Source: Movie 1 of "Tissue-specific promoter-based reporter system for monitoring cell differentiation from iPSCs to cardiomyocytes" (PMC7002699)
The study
The authors build two lentiviral reporters driven by cardiac promoters and test them in human iPSCs (made from skeletal myoblasts) during differentiation to cardiomyocytes, and in cardiomyocytes transduced after differentiation.

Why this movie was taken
It is a functional check of living cultured cardiomyocytes carrying both reporters. Red is probably mCherry, driven by the cardiac alpha actin (ACTC) promoter; green is probably GFP, driven by the constitutive mCMV promoter on the TNNT2 vector, so it marks cells carrying that vector and not TNNT2 promoter activity (which is read by luciferase, not visible here). Yellow is overlap of the two. Single panel, fluorescence overlay, 25 frames; frame interval not stated. Scale bar 500 µm. The movie is cited with the cells transduced after differentiation (at about day 20), but its label does not say whether they are these or cells differentiated from the modified iPSC line.

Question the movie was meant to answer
Does carrying the reporter vectors affect the contractile behaviour of the cardiomyocytes?

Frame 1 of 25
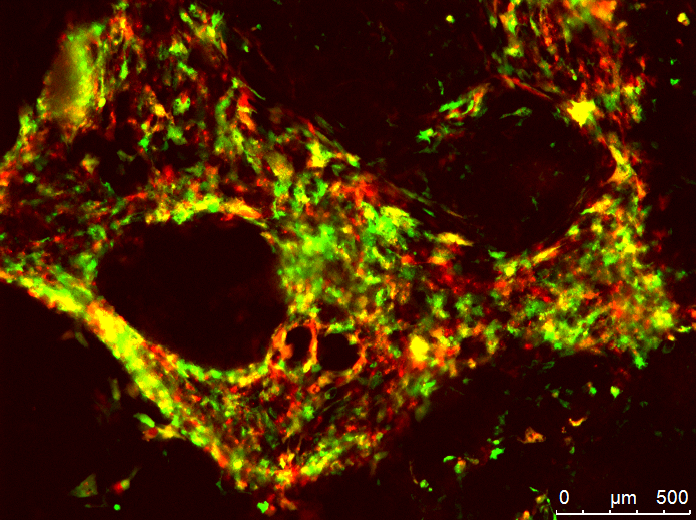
These human iPSC-derived cardiomyocytes have assembled into a connected, net-like tissue, and the movie asks whether it still contracts while carrying two lentiviral reporters. In such cultures, spontaneous depolarisation typically spreads through gap junctions. Calcium entry triggers further release from the sarcoplasmic reticulum, and calcium binding to troponin lets myosin pull on actin. Adherens junctions and desmosomes pass that force between cells, so a coupled network should shorten together and recoil as calcium is pumped away.

The labelled cells form dense sheets and thick cords around large gaps, with elongated cells following some gap margins, probably because tension aligns them there. The gaps lack reporter signal but could still hold unlabelled cells. Probable mCherry reports ACTC promoter activity, while probable GFP marks cells carrying the TNNT2 vector, not TNNT2 activity. Their patchwork, with many cells or overlapping layers showing both, fits uneven vector delivery and expression; differences in cardiac maturity may add to the mCherry variation. A few labelled cells lie apart from the network and may be uncoupled, making them useful references for motion.

One frame cannot show the contraction phase. Coordinated, reversible displacement would show that reporter-bearing tissue beats, but judging whether the vectors alter beating needs untransduced controls.

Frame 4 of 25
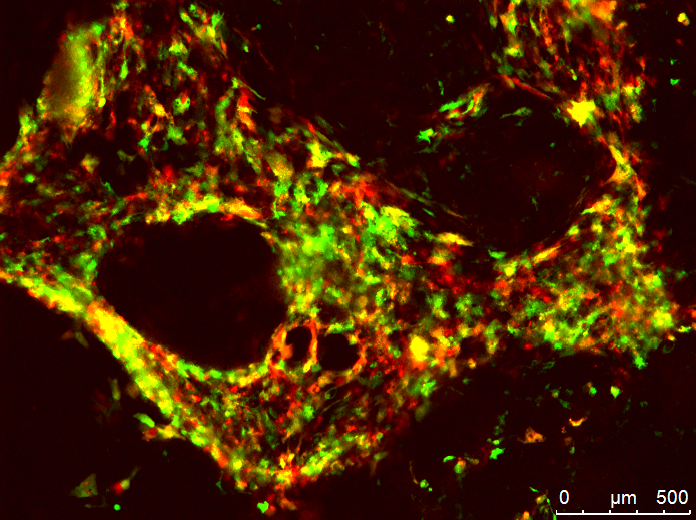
The cardiomyocyte network shows no visible contraction over these four frames: the cords, the gap margins and the cells spanning them hold their positions relative to the isolated cells outside the network. The simplest reading is that the tissue is relaxed between beats. In resting cardiomyocytes, SERCA and the sodium-calcium exchanger keep cytosolic calcium low, so troponin and tropomyosin limit myosin's access to actin, while iPSC-derived cells often drift slowly toward their next spontaneous action potential. Neither calcium nor voltage is reported here, so that state is inferred. A sustained contraction, a non-beating region or shortening too small to resolve at this scale would look the same, and with no stated frame interval the pause cannot be timed.

The ACTC-driven mCherry and vector-marker GFP patterns also hold steady, as expected of stable proteins, which reflect accumulated expression and not the phase of a beat. This stillness gives a baseline for any later shortening, but says nothing yet about whether the vectors impair beating.

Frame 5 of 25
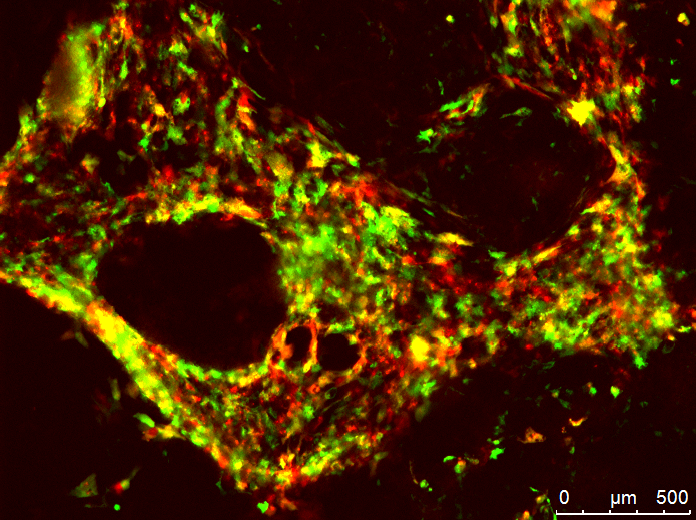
The cardiomyocyte network begins to contract. In the mCherry signal the bridge of tissue between the central sheet and the dense region beside the larger open gap is drawn about 7 µm toward that dense region, while the arm of tissue beyond moves 2-3 µm back toward it. The roughly 0.6 mm between them has shortened by a little over 1%, and isolated cells outside the tissue hold within about 0.5 µm. Opposed movement of this kind, against a still background, is what sarcomeres shortening in coupled cells would produce, presumably after calcium binds troponin. The outer end of the thick cord is also pulled 5-6 µm toward tissue beyond the field.

The GFP signal shows a different moment: the bridge has moved only about 1 µm, the cord is at rest, and only the arm beside the larger open gap has shifted by nearly 2 µm. A cluster carrying both reporters shows the same mismatch, so the two signals were probably recorded one after the other, at different phases of beating. The GFP image may catch the first pull, though which signal came first is unknown.

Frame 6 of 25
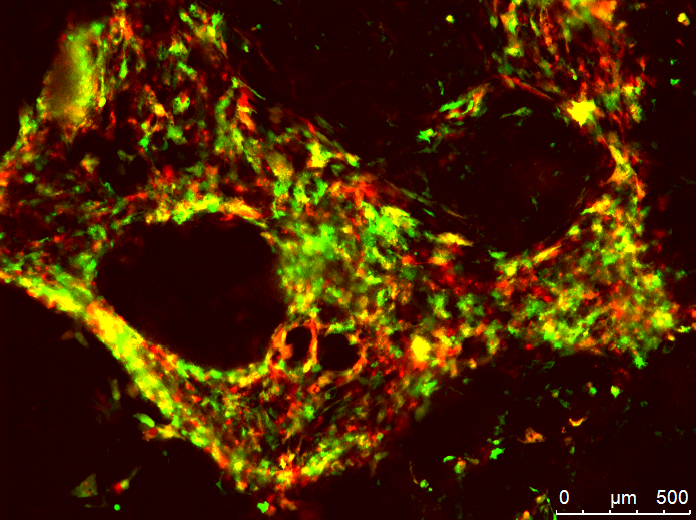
The cardiomyocyte network is near the height of a contraction. The bridge is now drawn 6-7 µm toward the dense tissue in both reporter signals, and the arm beyond is pulled 2-3 µm the other way, so the tissue between them is shortened by 7-8 µm, a little over 1% of its length. The isolated cells beyond the edge stay put, so the network itself is moving.

The pull extends well past the bridge: the outer end of the thick cord moves about 5 µm and the outermost corner of the lower sheet 2-3 µm, while the middle of the cord moves less than 2 µm. Movement at sites over a millimetre apart is expected if excitation spreads through gap junctions and junctions carry the force, but no voltage or calcium is reported here, and some parts may only be dragged by contracting neighbours. Tissue with accumulated signal from both vectors is therefore able to contract.

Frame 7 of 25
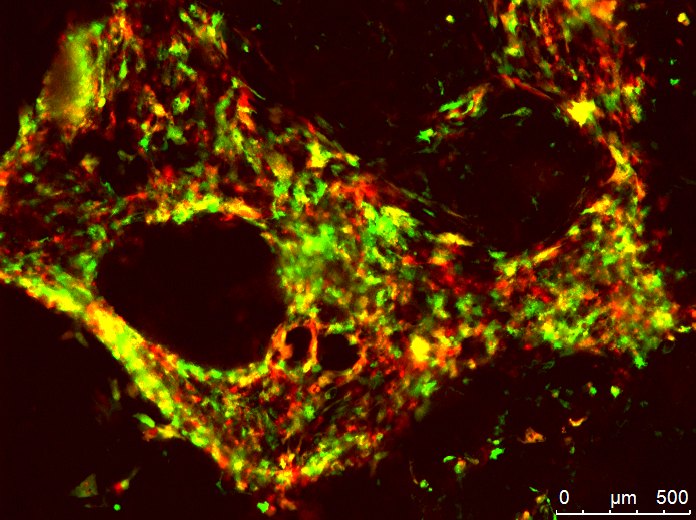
The contraction now looks different in the two reporter signals, which sample different moments. In the mCherry signal the bridge is still drawn about 7 µm toward the dense tissue, with the tissue between shortened by about 8 µm. In the GFP signal the bridge has gone most of the way back, to about 2 µm, although some shortening remains. The outer end of the thick cord is displaced 5-6 µm in both, and its middle has moved further than before, to nearly 3 µm.

The GFP image is probably the more relaxed phase for the bridge, as SERCA and the sodium-calcium exchanger lower cytosolic calcium and crossbridges detach. The cord has not relaxed with it, so the network does not move as one unit. The slender strand between the two small gaps moves by less than 1 µm, so it is either well anchored or pulled almost equally from both ends.

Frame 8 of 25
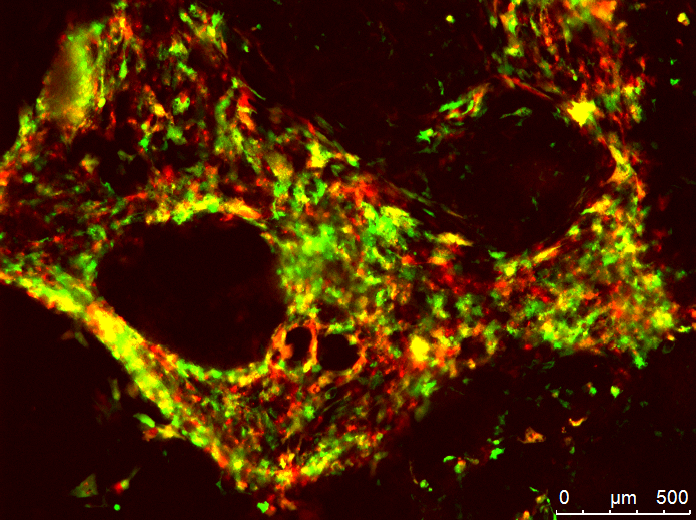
The bridge is relaxing while the thick cord is still pulled. Both reporter signals show the bridge only 1-2 µm from rest, yet 3-4 µm of shortening persists between it and the dense tissue. The middle of the cord is displaced about 3 µm, and the tissue around its outer end about 4 µm, toward tissue beyond the field.

The two signals agree closely, so this is probably a mid-relaxation state. Falling calcium would release the crossbridges, and stretched matrix, junctions and titin would then draw the bridge back. The cord's persistent displacement could mean that it was excited later, relaxes more slowly, or is being pulled by neighbours that are still contracted; displacement alone cannot separate these. Isolated cells outside the tissue again stay in place.

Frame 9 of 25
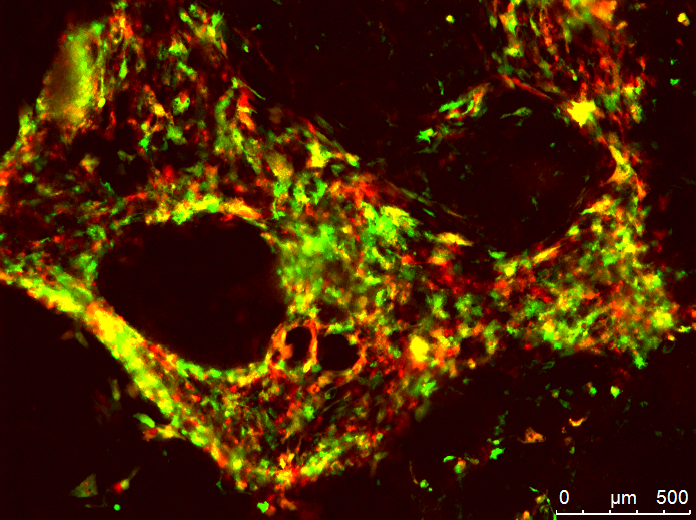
The bridge has returned to rest while the thick cord is still contracted. The bridge lies within 0.5 µm of its starting position, but the middle of the cord is drawn 3-4 µm toward its outer end, further than that end has moved in the mCherry signal, so the cord's outer part is itself shortening. The largest gap's nearby rim follows by 3-4 µm, as does the upper sheet on the same side of the network.

In the mCherry signal the bridge and the dense tissue are now about 1 µm further apart than at rest, which suggests passive stretch by contracting neighbours. In other iPSC-derived monolayers on rigid dishes, neighbouring regions show complex, multiphasic shortening even when their action potentials are identical, and modelling suggests that stronger cells stretch weaker ones [PMC9299844]. The difference between cord and bridge could therefore reflect uneven force as well as delayed excitation. The reporter signals themselves stay steady and do not follow the beat.

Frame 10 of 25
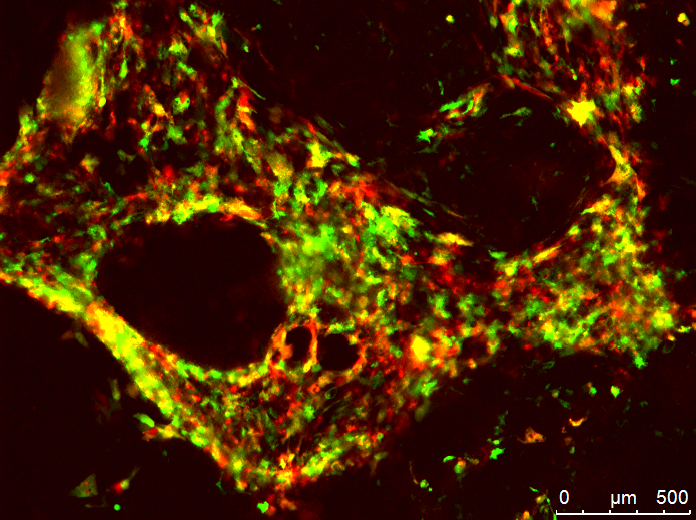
A further contraction is caught here. In the GFP signal the bridge, which had returned to rest, is again drawn about 7 µm toward the dense tissue with about 8 µm of shortening, and the cord's middle has gone back to within 1 µm of rest. This tissue has therefore pulled, recoiled and pulled again, which is beating and not a single slow deformation.

The mCherry signal shows the opposite phase: the bridge is relaxed and lies slightly on the far side of its resting position, while the cord and the rim of the largest gap are displaced 3-4 µm. Cells of the bright cluster carry both reporters, and their two outlines are about 7 µm apart, so this is one tissue seen at two moments, not two populations beating differently. The time between the two recordings is long enough for the tissue to go from one extreme of its motion to the other.

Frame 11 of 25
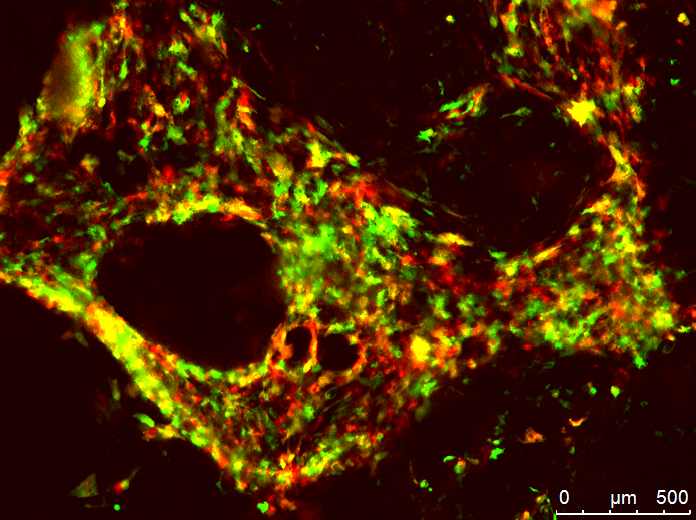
The bridge is strongly contracted again in the GFP signal, drawn almost 8 µm, and the near part of the dense tissue now moves 2-3 µm in the same direction. The focus of shortening probably lies deeper in the dense region, pulling both. The cord is close to rest at its middle.

The mCherry signal instead shows a mid-relaxation state, with the bridge about 1 µm from rest, about 3 µm of shortening left beside it, and the cord's outer end displaced 4-5 µm. Over the last three frames the mCherry states run from late to middle phase, the reverse of the earlier run from contraction to relaxation. A single beat is unlikely to run backwards, so successive frames probably catch different beats at different phases. The frame order is then not a true time course of one contraction, and no beating rate can be read from it.

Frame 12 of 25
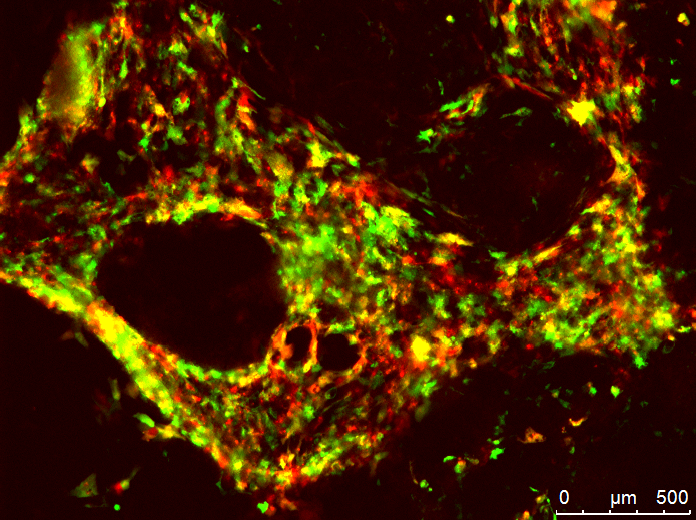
Both reporter signals now catch the bridge at the height of a contraction. It is drawn about 7 µm toward the dense tissue, which itself moves 3-4 µm in the same direction, and the cells at the margin of the larger open gap are pulled along by about 3.5 µm. The tissue between bridge and dense region is still shortened by about 5 µm, so the strongest shortening lies within and beyond this region.

The middle of the thick cord is within 1 µm of rest at this same moment, the mirror image of the state seen when the cord was displaced and the bridge relaxed. The two regions therefore contract at different phases. If the bridge leads, as is probable but not settled by frames that sample different beats, excitation or force could be reaching the cord later. Uneven strength and attachment could also separate them. The whole pattern recurs closely from beat to beat, which argues for an organised network and not random twitching.

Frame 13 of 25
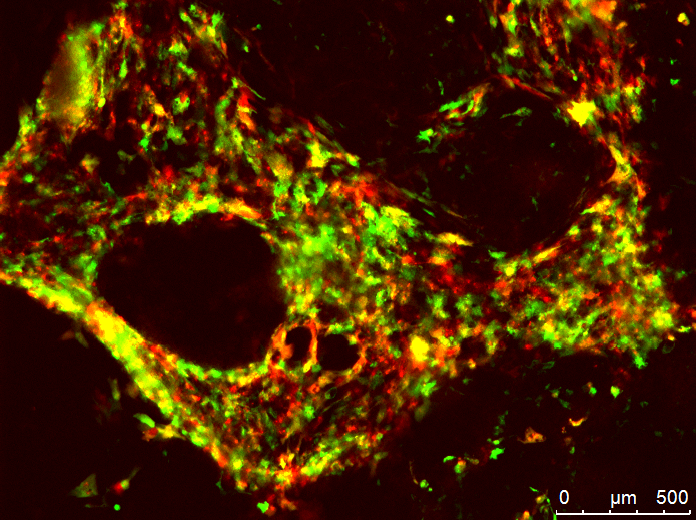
The network is caught with the bridge relaxed and the cord contracted. The bridge has recoiled to about 1 µm, while the middle of the thick cord is displaced 3-4 µm, the rim of the largest gap 2-3.5 µm and the upper sheet about 4 µm. The state closely matches one seen several frames earlier, so the same late phase recurs. In the GFP signal about 3 µm of shortening still lingers beside the dense tissue, so that image is probably slightly earlier in relaxation.

Movement of a few micrometres, near 1% of tissue length, is modest. In other work, sheet-shaped iPSC-derived cardiomyocytes moved about 2 µm and largely detached, net-shaped ones about 100 µm [PMC5940117]. The motion here is nearer the attached sheets, probably because adhesion to the dish keeps much of the contraction nearly isometric. Its size therefore measures restraint as well as force, and cannot by itself show whether the vectors weaken contraction.

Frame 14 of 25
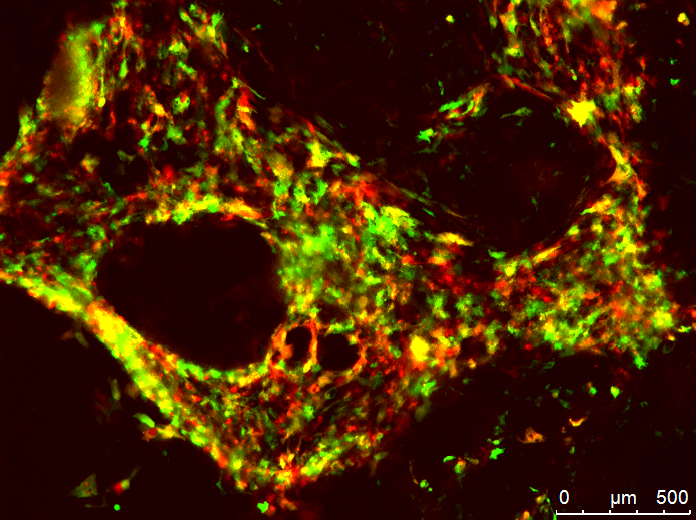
The thick cord bordering the largest gap is contracted while the rest of the network has relaxed. In the GFP signal the middle of the cord is displaced 4 µm toward its outer end, the nearby rim of the gap follows by 2-3 µm, and the upper sheet is drawn about 6 µm outward. The bridge is at rest. In the mCherry signal the cord too is within 0.5 µm of rest, so that image falls in diastole.

The cord is probably a main load-bearing element, because cells that pull on each other across a gap tend to compact into taut bundles. Its movement along its own length, with many cells carrying both reporters, fits active shortening of the cord and the tissue beyond it, though some of the displacement may be passive pull from outside the field. Vector-carrying tissue thus takes part in the beat, whichever part generates the force.

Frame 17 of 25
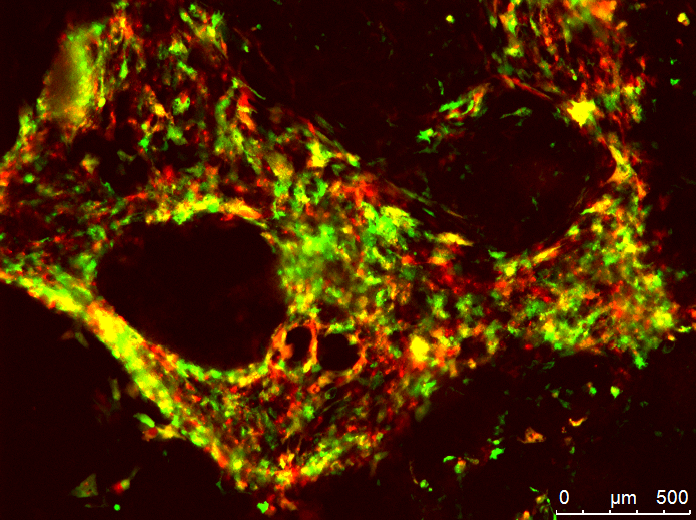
The network is mostly in diastole over this interval, with the cord's contraction still caught in some images. Both signals show full rest at first, and mCherry stays there. In the GFP signal the middle of the cord is then displaced by about 2 and then 2.6 µm, its outer end by 3-4 µm, and the upper sheet briefly by more than 6 µm, while the bridge does not move. These graded, cord-only states are probably samples from the slow tail of relaxation in different beats, when calcium has fallen and the last crossbridges release.

The rest position is not quite that of the opening frames. The sheet beside the bridge and the dense tissue beyond it now settle 2-3 µm away, whereas isolated cells outside have moved by less than 0.5 µm. The tissue may relax to a different degree between beats, or repeated pulling may have made junctions and matrix creep; a small change in focus could contribute. The bridge and cord therefore recover at different phases, but the network regains a stable resting shape.

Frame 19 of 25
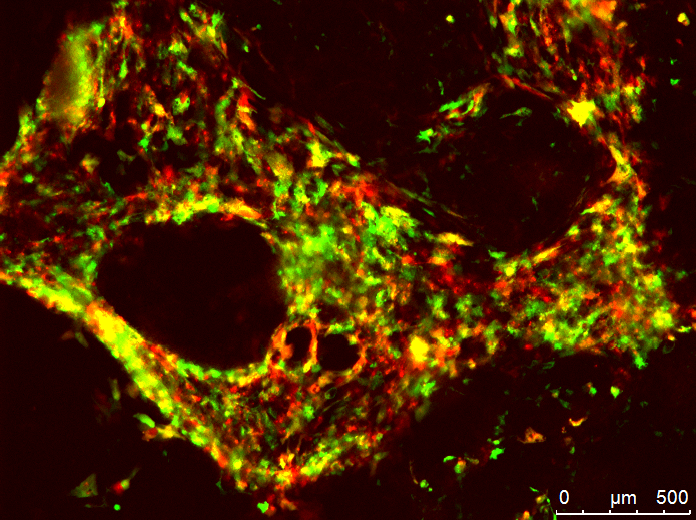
The cord side of the network is contracted in both signals, while the bridge rests. The middle of the thick cord is displaced 2-4 µm and its outer end 3-4 µm. In the GFP signal the rim of the largest gap follows by nearly 4 µm, and in the mCherry signal the upper sheet is first drawn about 7 µm outward and then mostly returns.

Labelled tissue encloses this gap, so simultaneous, equal shortening around it would narrow it evenly. The gap shows no clear change in area; its cord-side rim is instead displaced with the cord, so the loop is pulled mainly from one side, toward tissue beyond the field. The bridge does not join in, and in the GFP signal it lies about 1 µm further from the dense tissue, as if slightly stretched. Uneven, phase-shifted force fits these images better than one synchronous contraction. Whether a conduction delay or regional differences in force and attachment cause it would need voltage or calcium imaging.

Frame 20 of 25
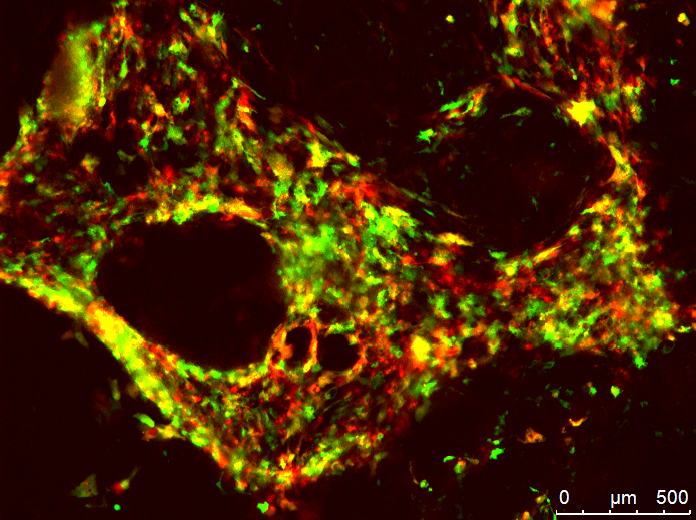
The bridge makes its largest pull so far. In the GFP signal it is drawn 8-9 µm toward the dense tissue, the arm beyond is pulled about 2 µm back, and the tissue between shortens by about 8.6 µm, or 1.5%. The lower sheet's outer corner is also displaced nearly 4 µm, while the middle of the thick cord is only about 1 µm from rest. This is a renewed contraction after a stretch of relaxed or cord-only images.

The mCherry signal catches the network almost at rest: the bridge is barely beyond its resting position, and the arm beside the larger open gap has moved by only about 1 µm. This matches the small early pull seen at the very first contraction, so it is probably an onset state. The double-labelled bright cluster again has its two outlines separated, by about 5 µm, which confirms fast movement of the same cells between the two recordings. The amplitude shows no loss of contraction as imaging continues.

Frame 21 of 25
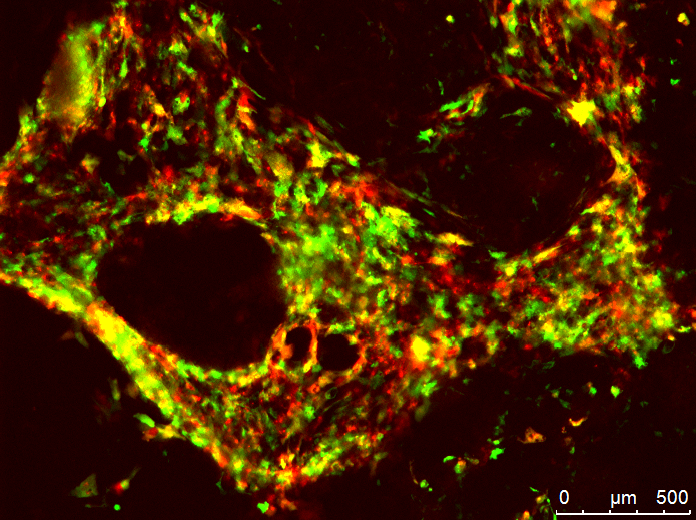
The contraction of the bridge persists in the GFP signal, still drawn 6-7 µm with about 8 µm of shortening, and the tissue around the cord's outer end has begun to move, by about 4 µm. This combination, with the bridge near its peak and the cord end joining in, is probably slightly later in the beat than the preceding GFP image. The mCherry signal shows the late phase: the bridge has relaxed past its resting position, while the cord and the rim of the largest gap are displaced 3-4 µm and the upper sheet about 5 µm.

The blurred, dome-like mass at the tissue's outer edge is probably a thicker aggregate rising out of the focal plane. In other iPSC-derived cultures such clusters can beat visibly, but here its glow and sharpness stay nearly constant and any sideways movement is at most 1-2 µm, too uncertain in so blurred a mass to call a beat. The attached sheet and cord therefore give the clear evidence of contraction.

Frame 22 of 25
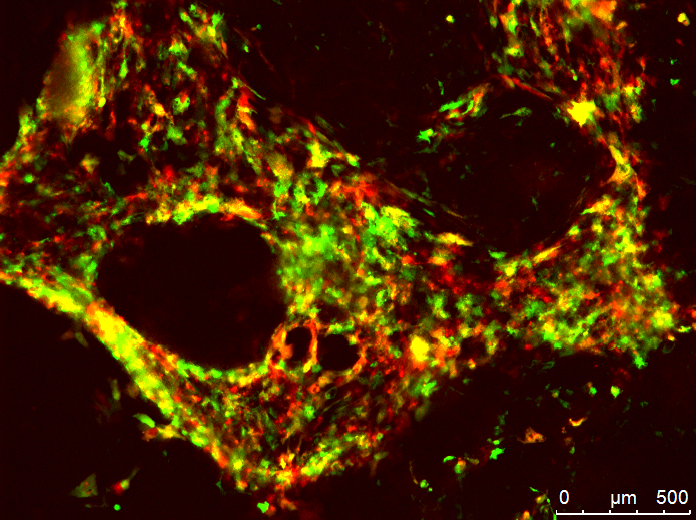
The network is relaxing at the bridge and contracted along the cord. In the GFP signal the bridge is back to about 2 µm, close to its resting position, with 4 µm of shortening still left beside the dense tissue, while the middle of the cord is displaced nearly 4 µm and its outer end about 5 µm. The mCherry signal shows a later state: the bridge is at rest, the cord is only 1-3 µm displaced, and the upper sheet is drawn about 7 µm outward.

Neighbouring cells within each region move together and in a shared direction, as expected of mechanically joined cells. The slender strand between the two small gaps moves by less than 1 µm, so it is little affected by the beats on either side. The same sequence of regional states has now appeared repeatedly, with the bridge and cord out of phase each time, which makes a stable, organised pattern of contraction more likely than irregular twitching.

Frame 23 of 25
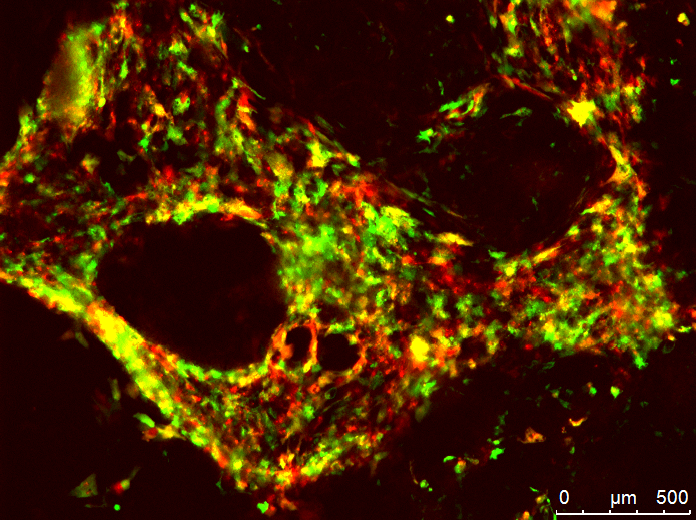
The network is almost fully relaxed in both signals. The bridge and the thick cord have returned to the resting shape they held between earlier contractions, with both cord and cord end within about 1 µm. Only the upper sheet remains drawn outward in the mCherry signal, by about 5 µm, and it is probably the last part to relax. Diastole therefore follows contraction here, with troponin and tropomyosin again limiting crossbridge formation as calcium is cleared, although calcium itself is not reported.

The small change in resting shape persists: the sheet beside the bridge lies about 3 µm from its position in the opening frames, whereas isolated cells outside have moved by less than about 0.5 µm. Slow creep or altered resting tone remain guesses. The unchanged mCherry and vector-marker patterns confirm that both proteins report accumulated expression, while the movement of the cells carrying them reports the beat.

